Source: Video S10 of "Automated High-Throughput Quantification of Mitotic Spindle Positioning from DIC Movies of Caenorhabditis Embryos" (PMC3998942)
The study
The authors wrote ACT, an ImageJ macro that follows the two centrosomes (spindle poles) of one-cell Caenorhabditis embryos in label-free DIC movies. It searches for smooth, low-granularity discs in the granular cytoplasm, starting from positions clicked by the user.

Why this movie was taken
It is the macro's output for one input movie (Video S9), made so that tracking can be checked by eye. Species and genotype are not given. One DIC view, anterior left. Cyan marks the program's anterior centrosome position, magenta the posterior: circle, scanning circle; small filled box, search limits (boundary box); large square, apparently the window where granularity is computed. BB and SC are relative boundary-box and scanning-circle sizes. The black line and "Distance" join the two reported positions. Yellow dots are not explained. By default the anterior is tracked forward in time, the posterior backward. Printed clock 65.00 to 131.50 s; standard acquisition 0.5 s per image, 0.129 µm per pixel; time points may span more than one frame.

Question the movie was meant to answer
How do the program's reported positions compare with the centrosomes visible in the DIC image over time?

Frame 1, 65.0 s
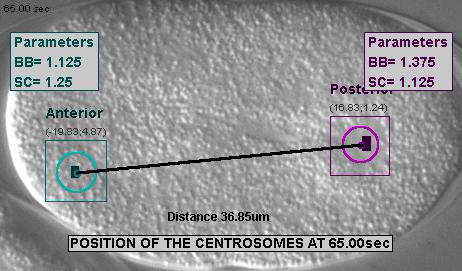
This is a one-cell nematode embryo in mitosis. Its spindle forms between two centrosomes, whose astral microtubules reach the cortex. In *C. elegans*, cortical Gα–GPR-1/2–LIN-5 complexes anchor dynein, which pulls on these microtubules. Stronger posterior pulling shifts the spindle off-centre and often rocks it in anaphase, so the first division is unequal (PMC5794175). Yolk granules and other organelles give the DIC texture; spindle and centrosomes exclude them and look smooth. The movie tests whether ACT's low-granularity search stays on those smooth discs.

The embryo is still undivided: no clear cleavage furrow indents the cortex, and I see no round pronuclei. A smoother, slightly streaky zone near mid-embryo is probably part of the spindle midzone. Its posterior pole is a smooth disc, but no anterior disc can be seen in this plane, so the anterior aster is probably out of focus. I cannot fix the mitotic stage from this frame alone.

The posterior mark lies on its smooth disc. The anterior mark lies in fully granular cytoplasm close to the anterior cortex, with no disc inside its circle. The 36.85 µm separation spans well over half the embryo, longer than a *C. elegans* first-division spindle usually becomes even in late anaphase. The anterior mark is therefore off its centrosome, and this distance should not be read as spindle length.

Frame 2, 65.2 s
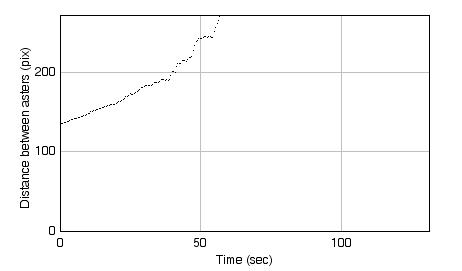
The embryo itself is not shown in this frame, so nothing new can be said about its cytoplasm, spindle or cortex. Instead the macro plots its aster-to-aster distance against time for the run, although the curve leaves the scale before the end.

For roughly the first 38 s the distance climbs fairly steadily from about 135 to 190 pixels, or 17 to 25 µm at the standard scale. That is about 0.2 µm/s, near known *C. elegans* anaphase elongation rates, when cortical dynein pulls the poles apart and the midzone slides, so this stretch could reflect real spindle elongation.

The trace then alternates between plateaus and jumps, some exceeding 1 µm/s, and leaves the scale near 57 s. Viscous cytoplasm and a continuous spindle make such steps unlikely as pole motion; the macro probably hopped between smoother patches of cytoplasm. Since anterior errors accumulate forward in time by default, this fits the suspected anterior loss, though distance alone cannot say which pole slipped.

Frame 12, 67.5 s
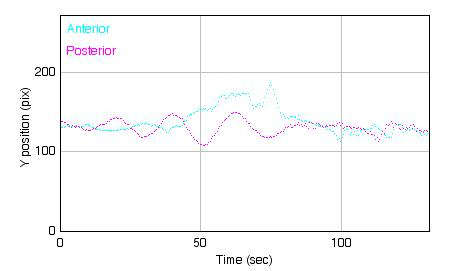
The posterior centrosome rocks across the embryo's long axis, then settles. Its transverse position swings regularly, with peaks near 20, 40 and 62 s, a period of about 21 s. The swings widen to roughly 40 pixels (about 5 µm) and fade by 80–85 s. In *C. elegans*, anaphase rocking is a balance of this kind: cortical dynein on opposite sides alternately wins the tug on astral microtubules, and the swings die as net pulling falls.

Until about 40 s the anterior trace makes smaller, opposite swings, as expected of a linked spindle under weaker anterior pulling; in *C. elegans* the two poles rock out of phase, the posterior one more widely (PMC5794175). It then climbs in steps, plateaus and spikes near 75 s without matching the posterior rhythm, which supports anterior tracking loss beginning around 40 s. Small jumps in both traces after 100 s are probably tracking noise.

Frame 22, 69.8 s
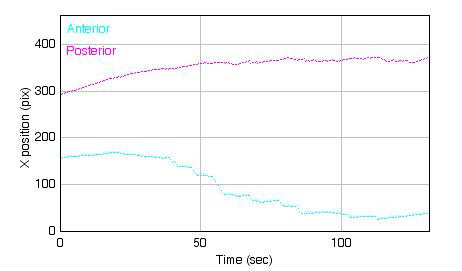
The spindle first elongates mainly by moving its posterior pole, as expected if cortical dynein pulls harder at the posterior. Along the embryo's long axis, the posterior centrosome advances about 5 µm in the first 20 s (roughly 0.24 µm/s), slows, and levels off near 50 s. The anterior pole first drifts about 1.3 µm toward the posterior, then returns by 38 s. The spindle midpoint therefore shifts about 3 µm posteriorly, mostly in those first 20 s; between 20 and 38 s both poles move outward, with the posterior one contributing about two-thirds of the lengthening. The posterior pole's largest transverse swings, between 40 and 62 s, come as its advance slows and stops, so rocking outlasts displacement, perhaps because pulling is by then balanced along the axis.

From about 39 s the reported anterior position instead falls in steps, ending close to the anterior cortex, while the posterior trace stays smooth. This settles which mark caused the distance jumps: the anterior one, probably catching on successive smoother patches of cytoplasm.

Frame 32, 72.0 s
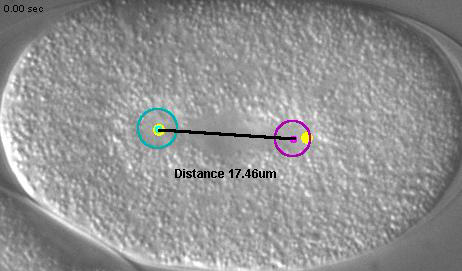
At 0.00 s on the printed clock, the start of the run, the embryo holds its spindle along the long axis and almost centred. The midpoint between the marks lies about halfway along the cell, so the roughly 3 µm posterior shift read from the plots would begin near the middle. Between the poles is a smooth, lens-shaped zone, probably where dense spindle microtubules exclude yolk granules. Some granules near the poles look streaky, perhaps ordered by astral microtubules.

Both marks lie in the small smooth discs at opposite ends of this zone, 17.46 µm apart, a plausible spindle length. Unexplained dots, probably user clicks, sit about 0.5 µm from the anterior mark but about 1.6 µm posterior to the posterior one, giving 18.7 µm between them. If the posterior was tracked backward, this gap is where its run ended relative to the click, so the printed length may be about 1 µm short. Tracking was nevertheless good here, with the anterior mark lost later.

The cortex has no furrow. Since the plotted length rises from the start, this is probably around anaphase onset, though chromosomes cannot be resolved. This is a return to an earlier moment, so the spindle did not shorten after 65 s.

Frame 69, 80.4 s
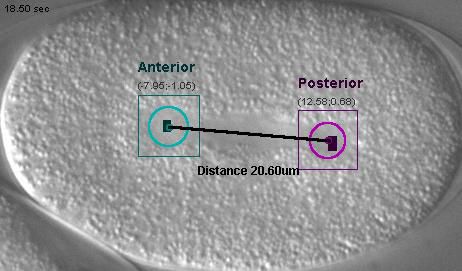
The spindle is lengthening and moving toward the posterior together, probably because cortical dynein pulls harder on the posterior asters than on the anterior ones. From 3.0 to 18.5 s the posterior centrosome advances 3.7 µm, at a nearly steady 0.24 µm/s. The anterior one trails about 1 µm in the same direction, as expected if the spindle's microtubules still link the poles and drag it along. The spindle therefore lengthens from 17.9 to 20.6 µm, while its midpoint moves about 2.4 µm off centre.

Both asters also enlarge: their granule-free discs widen across the axis from about 3.5 to 5 µm. In *C. elegans* the pericentriolar material likewise expands after anaphase onset under cortical pulling (PMC5829501), which fits this, although no centrosome marker is present.

Rocking has begun: the posterior pole swings toward one side until about 9.5 s, then crosses to the other, while the anterior pole makes a smaller, mostly opposite swing. This half-cycle fits the plotted 21 s rhythm. Both marks stay inside their discs, so tracking is believable here. No furrow indents the cortex. This is probably early to mid anaphase, but chromosomes remain unresolved.

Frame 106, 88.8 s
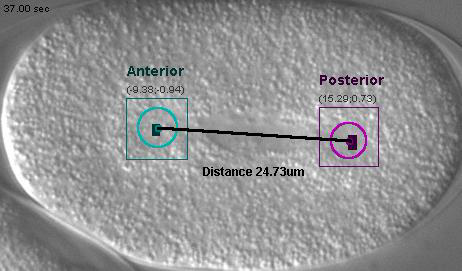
The spindle now lengthens from both ends: the anterior centrosome reverses its earlier drift and moves 1.4 µm toward the anterior, while the posterior one advances 2.7 µm, still about two-thirds of the total. Pole separation rises from 20.6 to 24.7 µm, about 0.22 µm/s, faster than before, although the posterior pole has slowed to roughly 0.15 µm/s. Probably the link between the poles has loosened as sister chromatids separated, letting anterior cortical pulling move its own aster, perhaps with midzone sliding adding to it.

Rocking grows meanwhile. The posterior pole swings about 2.9 µm across the axis between 21.5 and 31 s, then returns by 37 s; the anterior pole swings about 1 µm the opposite way. The granule-poor zone tilts with them, so this is real spindle motion, fitting the 21 s rhythm and unequal pulling.

The anterior aster is meanwhile leaving the focal plane. Its disc is sharp at 20 s, but granules gradually show through it, and by 36 s the texture there is about two-thirds as strong as in ordinary cytoplasm; the posterior disc stays clear. The anterior mark still sits on this fading disc at the end, but the contrast that ACT follows is nearly gone. No furrow indents the cortex.

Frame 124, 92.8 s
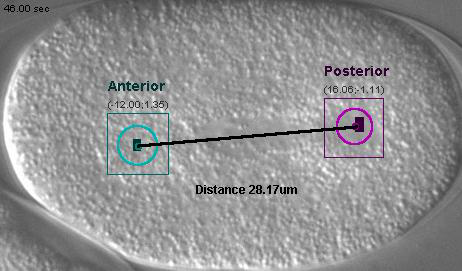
The posterior aster is rocking harder: its centrosome reaches one side at 40 s, then sweeps 2.8 µm back across the axis by 46 s, speeding up to about 0.7 µm/s. It advances only about 0.8 µm along the axis, so pulling on it is probably near balance lengthwise while dynein on opposite sides still alternates. The granule-poor midzone tilts with it, confirming real spindle motion, and no furrow indents the cortex.

The anterior aster is no longer visible. Its smooth disc disappears between about 37 and 40 s while the posterior disc stays sharp, so the anterior end of the spindle has probably tilted or drifted out of the focal plane. Its mark then moves 2.0 µm anteriorly between 38.5 and 41.5 s, about 0.7 µm/s, and onto cytoplasm nearly as granular as its surroundings. The posterior pole barely advances meanwhile, so this is a tracking slip rather than an aster being released. The mark also crosses the axis by 2.7 µm, opposite to the posterior pole, but with no disc under it that agreement is not evidence of tracking. The anterior track is lost from about 39–40 s, and the 28.17 µm separation no longer measures the spindle.

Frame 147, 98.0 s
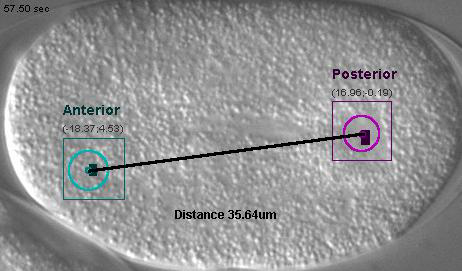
The posterior aster completes another rocking half-cycle. Its centrosome swings 2.4 µm to one side, turns near 51.5 s, then sweeps 3.3 µm back by 57.5 s, at about 0.6 to 0.7 µm/s. It advances only 0.9 µm along the axis, so lengthwise forces remain near balance while cortical dynein on opposite sides probably still alternates. The turn comes about 11 s after the one at 40 s, matching the plotted rhythm.

The anterior aster stays out of the focal plane: no smooth disc appears in the anterior half, and only the middle of the spindle and the posterior pole remain clear. With nothing to hold, the anterior mark advances 2.3 µm by 50 s, pauses until 53.5 s, then runs 3.9 µm anteriorly at about 1 µm/s while moving across the axis in the same direction as the returning posterior pole. A connected, tilting spindle should send the poles in opposite directions. By 57.5 s the smooth midzone lies 2 to 3 µm to one side of the joining line.

The mark is therefore wandering through ordinary cytoplasm, as it has since about 40 s, and the 35.64 µm distance is not spindle length. No furrow is visible.

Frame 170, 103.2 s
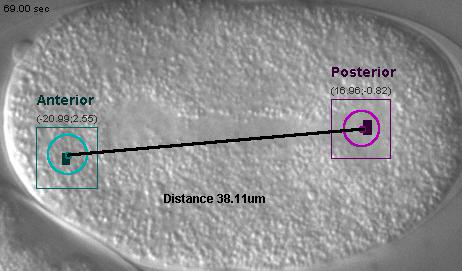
The posterior aster is near its strongest rocking: its centrosome completes the sweep begun near 51.5 s, about 5.3 µm in all, turns around 62–63 s, then returns 2.6 µm by 69 s at roughly 0.4 µm/s. It makes no net advance along the axis, so lengthwise forces still look balanced while cortical dynein on opposite sides probably keeps alternating. The half-cycle again takes about 11 s. Its granule-free disc has also grown, to 7 or 8 µm across the axis.

The true anterior aster comes back into focus. Within about 1 s, between 67 and 68 s, a smooth, roundish patch appears, joined to the posterior centrosome by a granule-poor midzone. It lies about 10 µm posterior to the anterior mark and 5 µm to one side, and gives a spindle near 28 µm long, not 38.11 µm. A probable polar body appears at the anterior cortex at the same moment, so this is a focus change, not an aster forming.

The anterior mark barely moved from 61.5 to 67 s while the posterior pole swung, then jumped 2.4 µm sideways, and it does not return to the aster now that the aster is visible. No clear furrow is visible.

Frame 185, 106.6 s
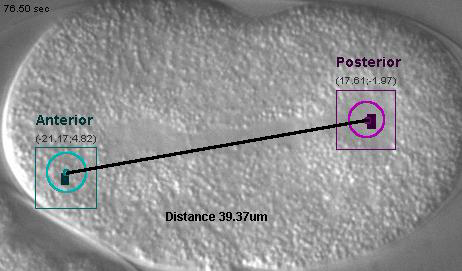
Cytokinesis has begun while the spindle is still rocking. One side of the cortex shows a faint indentation by about 71.5 s, and by 76.5 s it is a clear furrow; the opposite side shows none that is clear. In *C. elegans*, spindle midzone and asters direct RhoA-driven actomyosin contraction at the equator, and one-sided ingression is the usual pattern there (PMC12013513).

The posterior centrosome swings another 1.3 µm by 72.5 s, pauses, and begins to turn near 75.5 s. This half-swing totals about 3.9 µm, down from 5.3, so rocking is damping, probably as net cortical pulling falls. The smooth anterior patch moves about 2 µm the opposite way, as a connected spindle's pole should, supporting its identity as the true aster. It lies roughly 29 µm from the posterior centrosome, and the furrow falls within about 1 µm of their midpoint.

Between the asters, the smooth midzone ends in two denser bodies about 8 µm apart, probably the segregated chromosome masses. The midpoint of the reported 39.37 µm line falls about 5 µm too far anterior. The anterior mark drifts sideways, then jumps back 1.5 µm within a second, so it remains lost.

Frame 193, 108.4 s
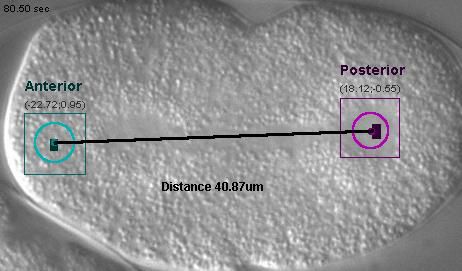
Cytokinesis is advancing mainly from one side while spindle rocking keeps damping. The furrow sharpens into a V and deepens by roughly 1 µm in 4 s, probably as an actomyosin band tightens at the equator. The opposite cortex, near the image edge, is only starting to lift from the eggshell in a shallow notch with a bright spot beside it, so the furrow is strongly lopsided.

The posterior centrosome swings back 1.4 µm across the axis at about 0.35 µm/s, roughly half its peak rocking speed, fitting weaker net cortical pulling. It also advances 0.5 µm, mostly after 78 s, a small shift that could reflect late elongation or furrow-driven cytoplasmic flow.

The smooth anterior patch shifts slightly the opposite way, as a connected pole should, and still suggests a spindle near 29 to 30 µm. The anterior mark moves the same way, but far too fast: 3.6 µm across the axis in 2.5 s, then slowing. Its circle remains on granular cytoplasm about 11 µm from the patch, so this spindle-like direction is not recovery, and 40.87 µm overstates spindle length.

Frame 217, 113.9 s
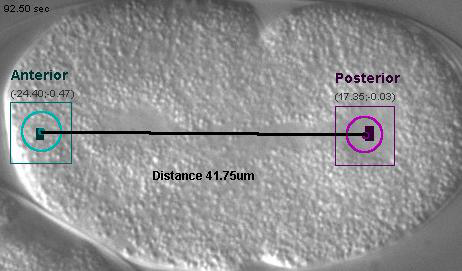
Cytokinesis continues as rocking dies away. Over 12 s the furrow deepens by roughly 1 to 1.5 µm, its tip shifts about 1 µm posteriorly and its walls close into a narrow cleft, probably as the equatorial actomyosin ring tightens and draws cortex inward. The opposite cortex shows a bright, slightly drawn-in spot near the equator, a second, much weaker ingression that changes little after about 84 s.

The posterior aster finishes a last half-swing of under 2 µm by about 84 s and then stops rocking; afterwards its mark only jitters within a smooth disc some 7 to 8 µm across. It drifts about 0.8 µm back toward the anterior, which may be tracking noise. The end of rocking fits weaker or better balanced cortical pulling. The smooth anterior patch stays about 30 µm away, suggesting that spindle elongation has nearly stopped.

The anterior mark holds near its old place until 84.5 s, then jumps 2.1 µm toward the anterior cortex by 86.5 s and stays there. The posterior pole and patch make no matching move, so this is another tracking slip, and 41.75 µm is not spindle length.

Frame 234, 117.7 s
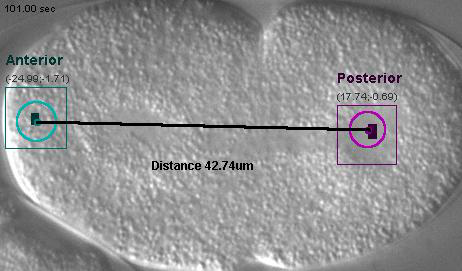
Cytokinesis is now the main movement, while the spindle looks nearly still. Over 8.5 s the furrow tip moves inward by roughly 1.5 to 2 µm, and its walls press together into a thin cleft. The contractile ring is probably pulling membrane inward from this side. The opposite cortex keeps its bright, slightly drawn-in spot but barely advances, so ingression remains strongly lopsided.

The posterior aster changes shape instead of position: its granule-free disc is now about 8 µm across the axis, wider than at the height of rocking, while the anterior one is only 4 to 5 µm across. In *C. elegans*, microtubule pulling flattens the posterior centrosome as it disassembles, whereas the anterior one stays round (PMC13643532). The posterior mark wanders by about 1 µm without a rhythm inside this broad disc, which offers no single smoothest point, so its final sideways step of 0.95 µm need not be movement.

The smooth anterior patch stays near its earlier place, supporting an almost stationary spindle. The anterior mark instead wanders up to 1.9 µm sideways near the cortex, then partly returns. The reported 1 µm lengthening, to 42.74 µm, therefore gives no evidence of spindle elongation.

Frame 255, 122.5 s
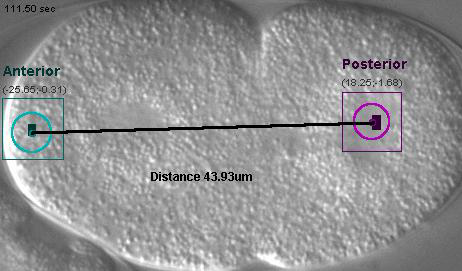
The embryo keeps cleaving from one side while its spindle stays almost still. The narrow cleft lengthens by about 2 µm in 10.5 s, roughly 0.2 µm/s, as the contractile ring probably keeps drawing in and closing its membrane walls. The opposite cortex keeps its slightly drawn-in spot but does not clearly advance.

The posterior aster keeps spreading across the axis, to about 9 µm, and becomes a flattened plate, as in the centrosome flattening known from *C. elegans* telophase. The anterior patch stays more compact, as a granule-poor oval about 30 µm away in an unchanged position, so the spindle is probably no longer elongating. This patch is the aster itself; a small smooth body near the posterior side of the cleft is probably a chromosome mass around which a nucleus can form.

The posterior mark shifts about 1 µm toward the furrowed side, mostly after 108 s, but stays inside the widened disc, whose far half remains behind on the other side. This is wandering within a broad smooth area rather than renewed rocking. The anterior mark still wanders on granular cytoplasm beside the cortex. The reported rise to 43.93 µm is therefore not spindle elongation.

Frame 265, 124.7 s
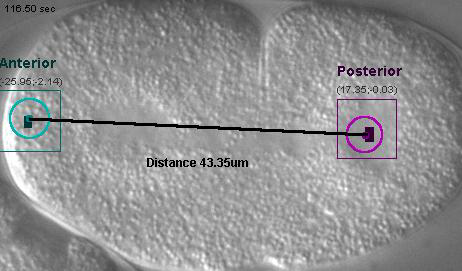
The embryo keeps cleaving from the same side while its spindle shows no clear movement. The cleft appears to reach about 1 µm deeper in 5 s, and its walls now stand out as two nearly parallel lines. These are probably the facing membranes of the future daughter cells, drawn inward behind the contractile ring. The opposite cortex's bright spot dims and the anterior patch clears at the end, so a slight focus shift may exaggerate the change. That cortex still does not clearly ingress.

The smooth anterior patch stays in place, far from the anterior mark, which drifts 1.8 µm sideways beside the cortex. The posterior aster remains a flattened plate about 9 µm across the axis. Its mark shifts 0.8 µm toward the furrowed side by 114 s, then 2.5 µm back by 116.5 s, staying within the plate; the plate's own visible centre moves by less than 1 µm, and that coincides with the focus shift. The mark has therefore slid along a broad smooth area and rocking has not resumed. If the default backward tracking was used, the program entered this excursion from later times and left it at earlier ones.

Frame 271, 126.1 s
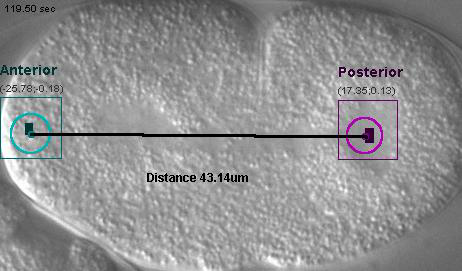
The embryo is still partway through its one-sided cleavage, and over these 3 s the spindle does not measurably move. The cleft stays thin and may reach slightly deeper, but its membrane lines change in sharpness and the opposite cortex's bright spot fades, so a small focus change could account for this. That cortex still shows no clear ingression.

The granule-poor anterior patch looks smoother and larger but keeps its place, as expected if the aster has come better into focus. With it, small smooth bodies become visible on either side of the cleft, between the two asters; these are probably the chromosome masses, where nuclei would re-form, so the patch itself is the spindle pole.

The anterior mark holds until 118 s, then moves 2.1 µm toward the unfurrowed side in three nearly equal steps of 0.7 µm, ending at the edge of its search box. Such uniform steps suggest motion capped by the search limit, not an aster being pulled. The posterior mark only jitters by about 1 µm within the flattened smooth disc and ends almost where it began. The 43.14 µm distance therefore still reports tracking error, not spindle length.

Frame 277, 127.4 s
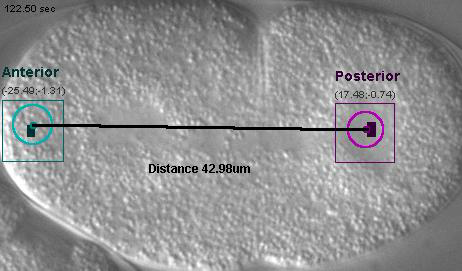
The embryo keeps its cleavage one-sided, and its spindle again shows no measurable movement over these 3 s. The cleft's membrane line stands out more sharply and may reach up to 1 µm deeper, a little over a third of the way across the cell, although focus could contribute. Its tip still lies several micrometres short of the smooth spindle midzone. In *C. elegans*, the closing ring eventually gathers the midzone microtubules into a midbody, but that stage is not reached here. The opposite cortex still does not clearly ingress.

The granule-poor anterior patch holds its place and shape, so lengthwise pulling on the asters looks balanced. It need not have ceased, because the posterior disc remains stretched across the axis. The anterior mark creeps about 0.05 µm posteriorly at every time point, too evenly for aster motion and probably set by the program, then shifts 1.2 µm toward the furrowed side in the last second. The posterior mark flickers by up to 1 µm within this broad smooth disc, without a rocking rhythm. The 42.98 µm distance therefore does not show spindle shortening.

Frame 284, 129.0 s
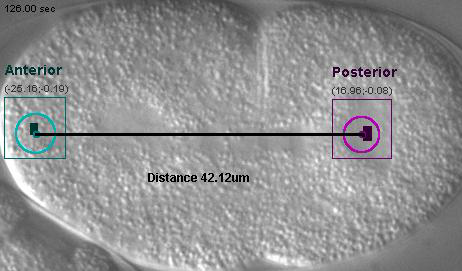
The embryo stays partway through its one-sided cleavage, and its spindle shows no clear movement over these 3.5 s. The paired membrane lines behind the furrow tip change in sharpness; at the steady rate of just under 0.2 µm/s seen over the preceding half minute, the cleft would deepen here by only about half a micrometre, close to what can be resolved. The opposite cortex's bright spot is more distinct by 126 s, but with no clear ingression this may only be focus.

The granule-poor anterior patch and the midzone beside it hold their places, and the posterior disc keeps its flattened shape, consistent with balanced pulling along the axis in late mitosis.

The reported distance falls 0.86 µm, to 42.12 µm, but this is not spindle shortening. About 0.3 µm comes from the lost anterior mark's continued 0.05 µm steps; it also jumps 0.7 µm toward the unfurrowed side at the end, matching the size of its earlier capped steps. The posterior mark supplies the other 0.5 µm, mostly between 123.0 and 124.5 s, while flickering sideways by about 0.6 µm within the broad smooth disc. A small real drift is possible, but the smooth zone does not clearly follow.

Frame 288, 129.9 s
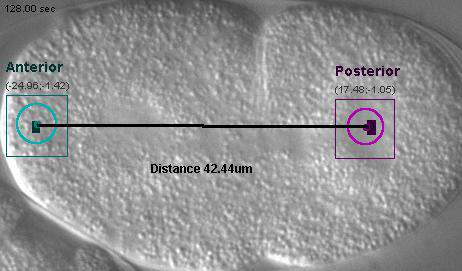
The embryo stays partway through its one-sided cleavage, and its spindle again shows no clear movement over these 2 s. The paired membranes behind the furrow tip remain visible; any deepening over so short a time is too small to measure, and the opposite cortex does not clearly ingress. The granule-poor anterior patch and midzone hold their places, so pulling on the asters is probably still balanced along the axis.

Both marks shift about 1 µm toward the furrowed side, but a rocking spindle would swing its poles in opposite directions, and the smooth zones do not follow. The anterior mark covers 0.7 µm of this in its first step, again matching the apparent cap.

The posterior mark advances exactly 0.13 µm, or one camera pixel, at every time point, too evenly for a pulled centrosome. With the anterior's 0.05 µm steps, this fully explains the reported rise to 42.44 µm. It also cancels the previous 0.5 µm posterior shift, making a small real drift then unlikely.

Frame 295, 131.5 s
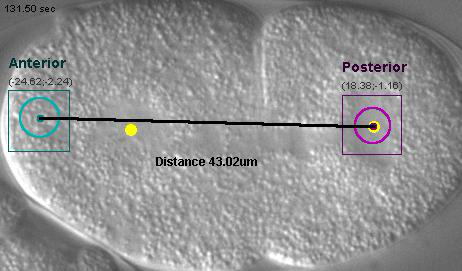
The embryo ends the movie still undivided, with its one-sided cleft about 40% of the way across and its spindle showing no clear movement over these 3.5 s. The furrow's paired membranes gain only about half a micrometre here, but some 2 µm since 119.5 s, so the contractile ring is still closing slowly. The anterior patch and midzone hold their places, and the posterior aster stays a flattened disc 9 to 10 µm across, about one and a half times the width of the anterior one, as expected if pulling is balanced along the axis but still deforms the posterior centrosome.

Unexplained dots in the final frame, probably user clicks, fall on that patch and on the posterior mark. They lie about 31 µm apart, supporting the patch as the true anterior aster and the earlier 30 µm estimate. From 17.5 µm at the start, or 18.7 µm between the first frame's dots, the spindle therefore lengthened by 13 to 14 µm, not the 25.6 µm implied by 43.02 µm. The anterior mark sits about 12 µm from its dot. The posterior match would be automatic if backward tracking began there.

The marks' unchanging steps, 0.13 µm posterior and 0.05 µm anterior, again explain the reported rise without spindle elongation.

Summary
In this one-cell embryo, presumably at first division, astral microtubules link the spindle poles to the cortex. In *C. elegans*, cortical dynein pulls harder on the posterior aster (PMC5794175), and the motion here fits that model, although no force or molecule was seen.

From 0 to 18.5 s (printed clock), the nearly centred spindle moved posteriorly as it lengthened from 17.5 to 20.6 µm, and both asters' smooth discs widened. By 37 s it had reached about 24.7 µm, with both poles then moving outward. The posterior pole rocked with a period of about 21 s. Its advance slowed after about 40 s, while its swings peaked at just over 5 µm between 40 and 63 s and faded by 80–85 s. The posterior disc meanwhile flattened across the axis, from 3 to 4 µm at the start to 9 or 10 µm.

A faint furrow appeared by 71.5 s, still during rocking, and was clear by 76.5 s. It deepened slowly and steadily from one side while the spindle nearly stopped at about 30 µm. At 131.5 s the cleft had crossed about 40% of the cell, so division was incomplete.

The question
The movie answers this clearly for anterior failure, but only partly for accuracy, because the overlays hide the discs and no independent track is given.

Both marks sit on smooth discs until about 37 s, although at 0 s the posterior mark lies about 1.6 µm from a dot that is probably the user's click. The anterior aster then fades from focus, from about 28 s, and is gone by 40 s; its mark slips away from 39–40 s onto granular cytoplasm. The loss probably comes from this missing contrast. When the aster returns to focus at 67–68 s, the mark is already about 10 µm away and never recovers. At 131.5 s it lies about 12 µm from a dot on the true aster, and the reported 43.02 µm exceeds the roughly 31 µm between dots.

The posterior mark stays within smooth cytoplasm throughout. Its late jitter, including an excursion around 108–116 s, happens inside the widened disc, which has no single smoothest point. Its final match may be automatic.

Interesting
1. Rocking peaks as posterior displacement stops. Lengthwise forces may balance while opposite cortical sides still alternate. I am fairly sure of the timing, but not of the cause. Test: track labelled centrosomes, cut asters with a laser, and partially deplete GPR-1/2 or LIN-5.

2. The anterior pole first follows the spindle posteriorly, then reverses around 18.5–21 s as pole separation speeds up. Loosening of sister chromatids or midzone links could free it to respond to anterior pulling. I am moderately sure of the reversal, since its disc was sharp then but also growing; the mechanism is a guess. Test: image labelled chromosomes and centrosomes together, then sever the midzone before and after the reversal.

3. The posterior aster flattens into a plate while the anterior one stays more compact. In *C. elegans*, pulling flattens the posterior centrosome during disassembly (PMC13643532, PMC5829501). I am sure of the shape change, but not that the smooth disc is centrosome material alone. Test: image labelled SPD-5 with and without GPR-1/2.

4. One side furrows for about 60 s while the opposite cortex shows only a shallow notch. One-sided ingression that depends on anillin is known in *C. elegans* (PMC12013513); compression may also matter. I am sure of the asymmetry in this focal plane, but less sure in three dimensions. Test: image labelled myosin and membrane in 3D, vary mounting pressure, and deplete anillin.

